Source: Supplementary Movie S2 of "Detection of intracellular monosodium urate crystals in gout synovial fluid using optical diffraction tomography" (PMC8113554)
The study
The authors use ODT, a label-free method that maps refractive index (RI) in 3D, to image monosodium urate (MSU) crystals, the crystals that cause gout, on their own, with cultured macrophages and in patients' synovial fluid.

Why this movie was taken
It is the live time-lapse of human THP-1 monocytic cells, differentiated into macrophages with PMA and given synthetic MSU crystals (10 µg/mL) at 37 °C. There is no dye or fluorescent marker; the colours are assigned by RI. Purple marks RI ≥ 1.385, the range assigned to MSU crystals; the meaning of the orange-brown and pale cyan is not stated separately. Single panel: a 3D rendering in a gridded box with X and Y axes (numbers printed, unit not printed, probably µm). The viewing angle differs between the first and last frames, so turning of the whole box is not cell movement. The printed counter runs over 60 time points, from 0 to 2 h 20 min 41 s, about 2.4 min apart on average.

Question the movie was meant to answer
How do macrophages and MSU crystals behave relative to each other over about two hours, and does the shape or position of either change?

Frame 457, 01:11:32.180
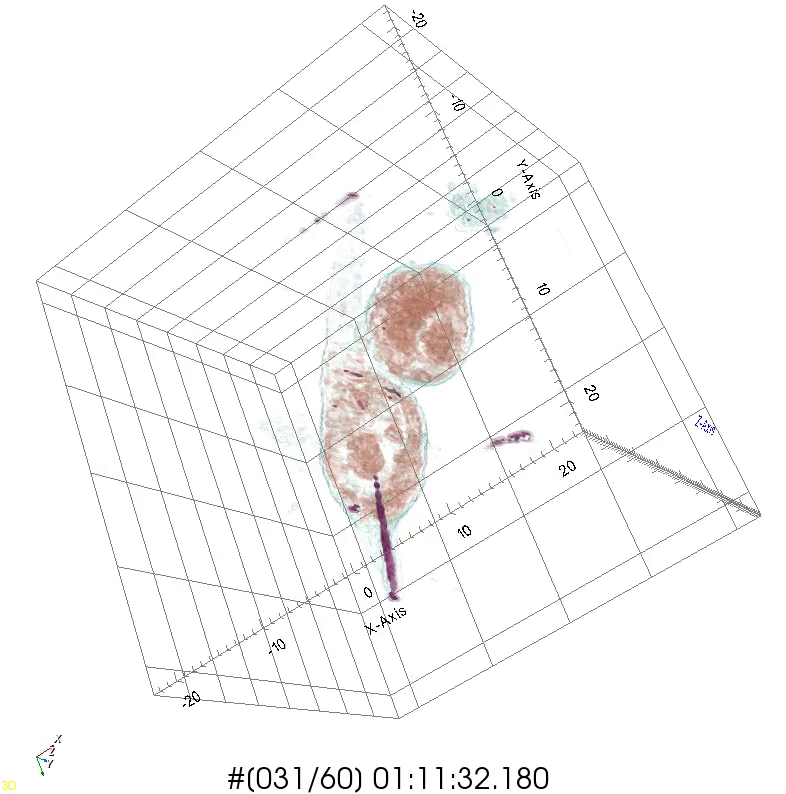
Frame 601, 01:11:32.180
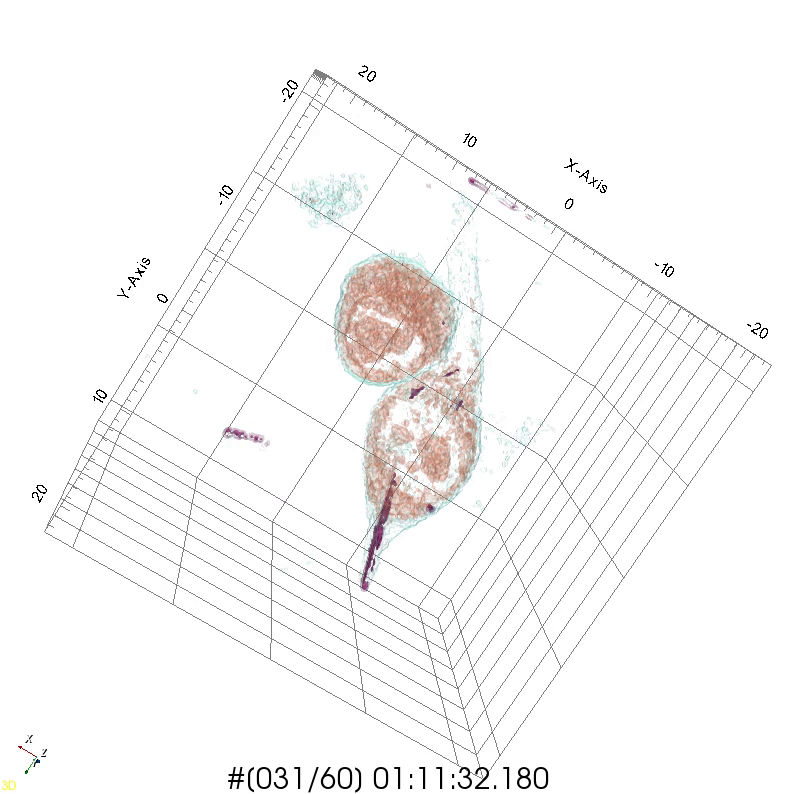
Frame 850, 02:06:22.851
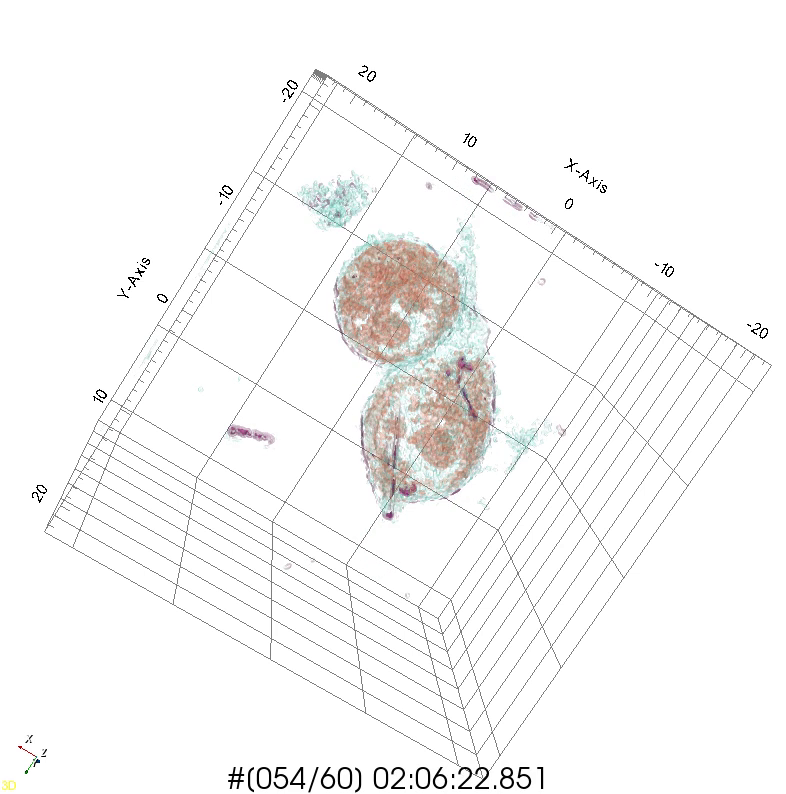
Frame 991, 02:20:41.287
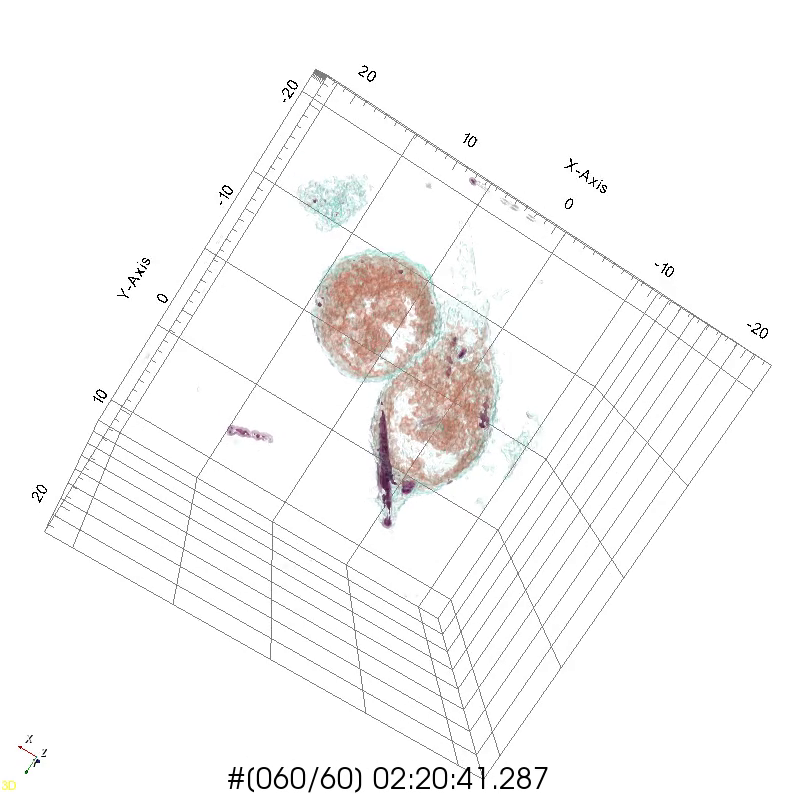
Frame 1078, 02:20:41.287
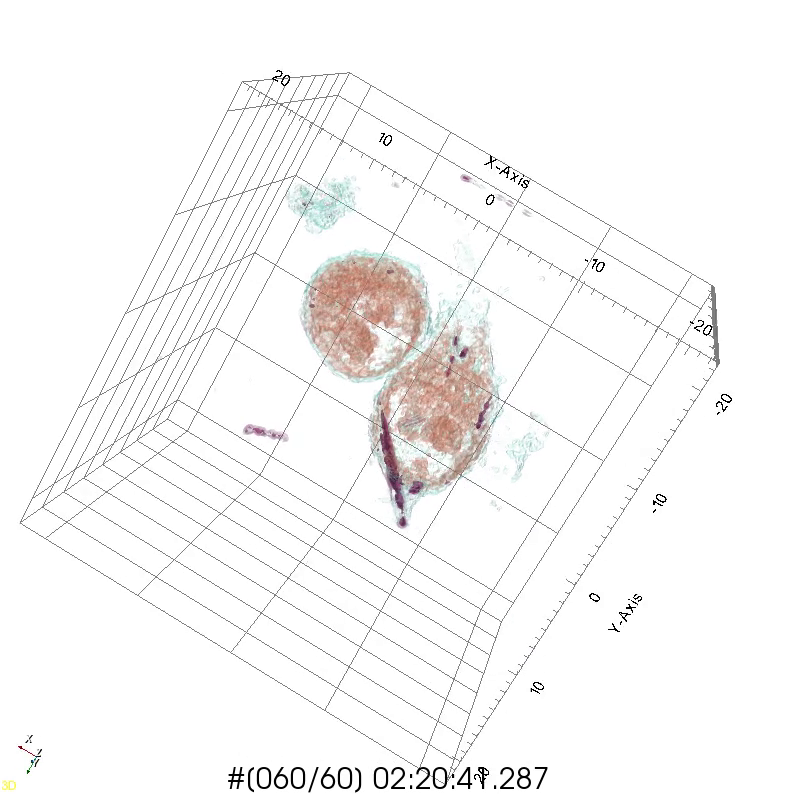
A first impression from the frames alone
The cell body withdraws sideways from a needle it had nearly covered. Seen: near 2 h 11 min the needle lies within the dense outline. By 2 h 18 min dense cytoplasm has drawn off one side and the shaft stands at the margin behind a thin low-index rim, while the free crystal keeps its place. Established: cells can abandon particles too long to enclose, called frustrated phagocytosis. Inference: this could be lateral shedding of an unsealed cup, an early step of expulsion, or the needle sitting in a groove on the cell face all along and being exposed as the cell rolls. Release along the flank rather than back along the entry axis would be an unusual route.

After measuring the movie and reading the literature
A gout needle ends at the cell's edge
In one cell of one movie, the cell material on one side of a partly engulfed gout needle thins to a faint rim in the last quarter hour; the cause is undecided and the needle is not seen to be released.

What cannot be settled comes first. Whether the needle was enclosed by membrane, and whether the cell rolled, needs cross-sections of the raw tomograms, a membrane-access test and a longer recording. None is possible from this rendered movie. The finding is one cell, one event, the last four time points.

The observation holds. The rendering view is fixed from counter 031 to 060. Orange material outside the needle covers 1,088-1,334 pixels at 032-035, 165 at 056 and essentially none at 058-060. Orange is only a narrow refractive-index band, but the outline in all colours also moves in: 37-40 pixels beyond the shaft early, 36 at 054, and 19 falling to 10 at 057-060, roughly 4 to 1 µm. The free crystal makes no matching step and the neighbouring cell does not fade.

Shedding along the flank is not established. A pale rim persists outside the shaft to the end. An earlier thinning at 049 reversed by 052. Edge-on, the inserted end was already near the margin of the dense body at 031, so the needle may have lain near the surface all along. Needle visibility varies thirtyfold between 055 and 058 and goes with less orange, so reconstruction may exaggerate the change.

Several measurements also go against a purely passive reading. The needle's in-plane angle is unchanged from 053 to 057 while the orange goes, and its middle stays within about 3 pixels from 056 to 060 while the outline approaches. Between 031 and 060 the needle turned 23° in the fixed view, but the axis joining the two cells turned 22.5°; other matched views leave about 11-19° of relative tilt, of unknown timing. The cell's right edge shifts at 058-059 but is back at 060. The free shaft up to the first orange reaches 54 pixels at 060, against 13-44 before, one point that would suit withdrawal.

The only other time-lapse, S5, shows a needle crossing and swinging with a RAW cell, without sideways exposure by eye: 0 of 1.

The source paper reports engulfment within two hours and not this change; the last panel of Fig. 2d still has orange outside the needle. Nearest known work is extension and retraction along microneedles; partial fibre uptake is known from asbestos.

My weights: passive shift, roll or shape change beside a flank-lying needle 45%; active local withdrawal 30%; display or reconstruction 20%; early expulsion 5%. Practical caution (inference): a needle inside the projected outline need not be enclosed.

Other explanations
1. Active local withdrawal of an unsealed cup (about 30%). For: the outline approaches a shaft whose middle stays in place within about 3 px over 056-060; the loss persists for four time points; the free shaft to first orange rises to 54 px at 060, above the earlier 13-44 px. Against: a pale rim of about 10 px persists; a similar dip at 049 reversed.
2. Colour-band or reconstruction effect as the main cause (about 20%). For: orange is only a narrow RI band with uncoloured gaps beside it (colour bar); visible needle purple goes from 32 px at 055 to 965 px at 058 and correlates with less outer orange (Spearman -0.54, all usable points; -0.32, p 0.14, up to 056). Against: the all-colour outline also moves and the neighbour cell does not fade.
3. Early expulsion (about 5%). For: the single 54-px value at 060. Against: no separation, movie ends.
4. Camera rotation: excluded.

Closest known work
Nearest: PMC13117700 (opened in passages): macrophages extend membrane along IgG-coated microneedles and then retract ('backtracking'). Same: a needle too long to enclose, extension then retraction. Differs: held, opsonised needle; extension and retraction are measured along the needle. Left as new: only the sideways thinning beside a free urate needle, in one cell, cause unknown.
PMC6549298 (opened in passages): live imaging of RAW 264.7 cells with asbestos, partial uptake of fibres over 10 µm. Differs: no sideways thinning in the passages read.
PMC12998087 (opened in passages): macrophages bend partly internalised fibres with pseudopods. Differs: flexible fibres.
PMC8113554 (source, opened): same movie, change not described.
PMC10019626, PMC7046190 (not opened, search hits): expulsion of fungi, a different process.

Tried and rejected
Camera motion: rejected. Orange-band loss as the sole cause: unlikely, since the all-colour outline moves. Needle tilt as the proven cause: withdrawn after the control in a check. In that control the free crystal's angle agreed within 5° in the five pairs where it could be paired, so the views match; in the pair 585/1065 it was not identified, so the +35° tilt measured there is not relied on. A check edge positions jump by up to 60 px; discarded and remeasured from the needle outward in a check. Literature searches found no report of sideways exposure of a urate needle; absence in title/abstract searches is weak evidence.

